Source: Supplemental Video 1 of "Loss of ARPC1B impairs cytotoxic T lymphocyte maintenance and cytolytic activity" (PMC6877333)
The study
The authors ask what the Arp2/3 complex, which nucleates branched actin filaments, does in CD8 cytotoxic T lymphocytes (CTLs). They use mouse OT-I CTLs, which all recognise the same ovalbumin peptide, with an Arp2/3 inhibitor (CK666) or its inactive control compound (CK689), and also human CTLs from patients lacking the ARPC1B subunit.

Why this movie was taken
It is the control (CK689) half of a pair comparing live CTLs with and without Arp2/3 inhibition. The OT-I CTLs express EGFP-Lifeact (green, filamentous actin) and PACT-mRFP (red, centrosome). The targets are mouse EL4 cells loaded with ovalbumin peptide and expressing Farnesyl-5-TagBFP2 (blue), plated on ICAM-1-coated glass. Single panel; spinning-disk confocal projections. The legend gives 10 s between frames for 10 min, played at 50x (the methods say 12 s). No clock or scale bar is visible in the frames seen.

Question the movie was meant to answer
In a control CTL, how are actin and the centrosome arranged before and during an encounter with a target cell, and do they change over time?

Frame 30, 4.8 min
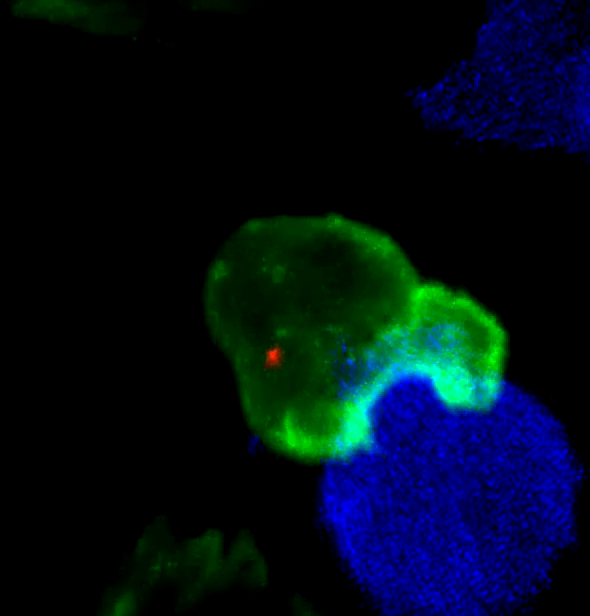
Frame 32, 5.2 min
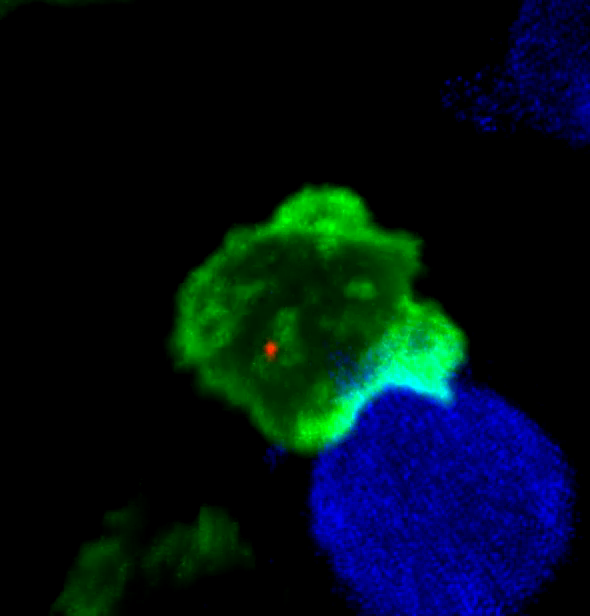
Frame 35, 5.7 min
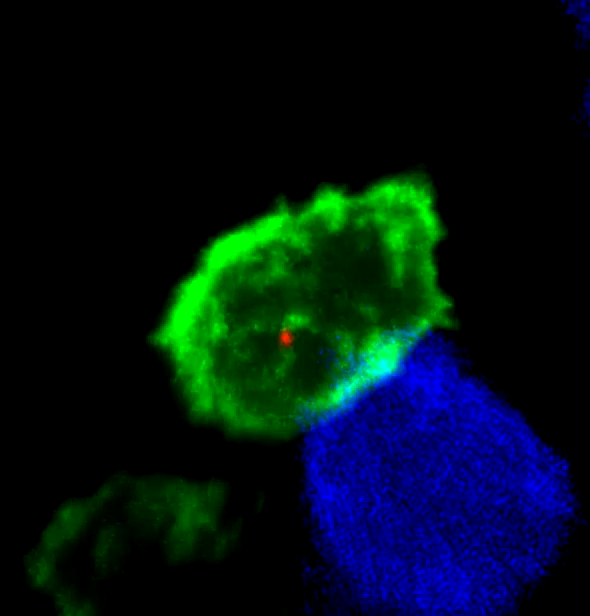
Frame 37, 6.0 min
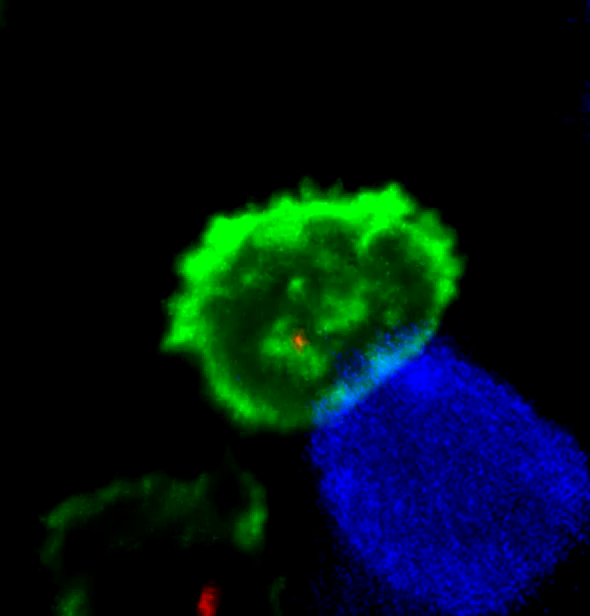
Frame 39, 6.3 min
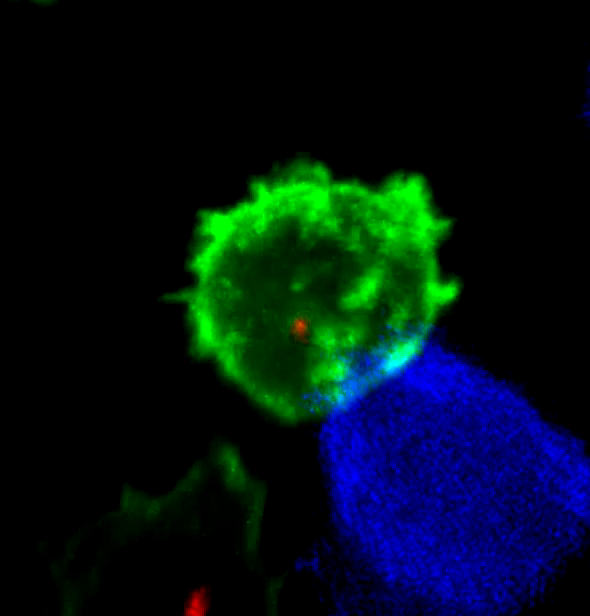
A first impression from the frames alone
Synaptic actin returns in repeated waves rather than one burst and one clearing. Seen: contact Lifeact is strong up to about 5.3 min, drops by 6.0-6.2 min, rebuilds at 6.3-7.3 min, opens centrally at 7.5-7.7 min, thins until about 9.0 min, then forms a dense band at 10.0 min. The strong episodes are a few minutes apart while the cells stay attached. The usual account is a single accumulation followed by clearing. Inference: the synapse may be an excitable actin system, or each wave may follow a calcium or receptor signalling pulse. The centrosome jumps only during the second wave, so the first may be a failed attempt.

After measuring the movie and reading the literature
Actin at a killer-cell contact builds up twice
In the one control mouse killer T cell filmed, actin at the contact with its target built up, faded, built up again as the centrosome docked, faded and began to return; this looks more like successive steps of one attack than a rhythm, but the cause was not tested.

What cannot be tested comes first. There is one CK689 conjugate, shown as a projection, without a calcium, lipid or granule reporter. No cause can be assigned, and how often control cells do this is unknown.

The observation itself holds in 1 of 1 control cells. Contact Lifeact rises to 156 grey levels at 5.2 min, falls to 69 at 6.0, rises to 166 at 7.5, falls to 88 at 8.8 and is back at 149 in the last frame. Both peaks and both troughs keep their times at all nine threshold settings and in a thin seam on the target edge. The third rise is incomplete and smaller as a share of the cell, with the cell clipped by the image edge. Saturation blunts the peaks. Under the strictest whole-cell normalisation only the 6.0 min trough stands out; against signal away from the contact, all four turning points do.

The episodes are not alike. First, lamellipodia embrace the target and retract; the cell rounds, and the whole contact dims while the rest of the cell brightens. This is not simple redistribution, since total signal rises by about 43%, and summed contact signal peaks before 5.2 min. In the second, a compact band forms, the centrosome comes within 12 px by 7.2 min, and the centre opens briefly at 7.5-8.2 min. In the third, the band refills as the centrosome withdraws and new lamellipodia extend away. The centrosome had been approaching since first contact, so the idea that it moves only in the second episode is wrong.

Other cells weaken a control-specific claim. The human CTL shows several rises. The Arp2/3-inhibited CTL, once its mask was corrected, also falls from about 2.2 to 1.5 and partly returns. The human contact area varies about every 1.8 min, but band intensity is not significantly periodic.

Ritter 2015 describes the rich first contact, the loss, docking, recovery and departure. What remains is whole-contact loss and return before docking, in one cell. The paper's Figure 3C shows it in stills without comment; Figure 3B and Supplemental Figure 1 use fixed cells.

I favour successive steps of one encounter (about 60%), with geometry, excitable actin and signalling pulses still open. Contact actin from first touch in many control conjugates, en face and with calcium, would decide.

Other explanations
A. Excitable synaptic actin (about 12%). For: peaks 2.3 min apart plus a third rise; several peaks in the human CTL, whose contact area varies about every 1.8 min (autocorrelation 0.40-0.43, p 0.000-0.006). Against: two complete peaks cannot show a period; human band intensity is not significantly periodic (p 0.07-0.29), and its actin share only at the higher target threshold (p about 0.03; 0.14-0.18 at the lower); episodes differ in pattern.
B. Calcium or receptor pulses, with a failed first attempt (about 10%). For: the centrosome stalls at 65-70 px at 4.5-5.3 min and docks later. Against: it advances (69 to 48 px) as the first episode collapses. Not tested: no reporter.
C. Projection geometry or focus as the main cause (about 13%). For: projections of 0.8 um stacks; arms over the target and a tilted contact (frames 44-45) inflate the band; total signal changes by 43%. Against: contact width stays about 170-200 px from 5.3 to 8.2 min; at 6.0 min the band is dimmer than the same cell's cortex; the thin seam agrees. Excluding it needs the raw stacks.
D. Other, including segmentation, saturation, bleaching or splicing (about 5%; the latter made unlikely by).

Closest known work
Nearest: PMC4448150 (Ritter 2015; passages opened), same laboratory's type of system with Lifeact, PACT and EL4-blue targets. Same: actin-rich projections at first contact, actin loss, centrosome reaching the membrane at about 6 min on average (here about 4.8 min), actin recovery across the synapse, departure with a new distal lamellipodium. Left as new: loss across the whole contact and return before docking, in 1 cell.
PMC5559056 (Ritter 2017, recovery ends secretion): tried, not available; known here only through PMC7890359 (passages opened), which calls the reorganization reversible, and PMC8966475 (passages opened), which sees transient depletion, recovery and edge protrusion/retraction in OT-I CTLs on glass.
PMC8302442 (passages opened): signal strength sets the rate of docking and calcium flux; no repeated actin peaks in the passages read.
PMC12936205 (passages opened): outward actin waves inside primary T-cell synapses on bilayers; travelling within the contact, not whole-contact rise and fall.
PMC4549951 (passages opened): phased shape change of CD4 T cells on dendritic cells.
PMC4956410 (abstract only): calcium influx organizes synaptic actin.

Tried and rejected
Rejected: bleaching, duplicate frames and threshold choice as causes; the centrosome moving only in the second episode; significant periodicity of band intensity in the human CTL; my own earlier statements that CK666 shows a plateau (the mask had merged with a neighbour and flickered; corrected in a check, frames inspected), that actin simply moved from contact to cortex (total signal not conserved) and that central opening precedes docking. Video 6 autocorrelation is uninformative, with its maximum at the shortest lag tested. Searches for repeated contact-actin build-up in CTL-target pairs found no direct match; Ritter 2017 could not be read. Not possible here: en-face reconstruction, calcium or DAG imaging, longer recording, more control cells.

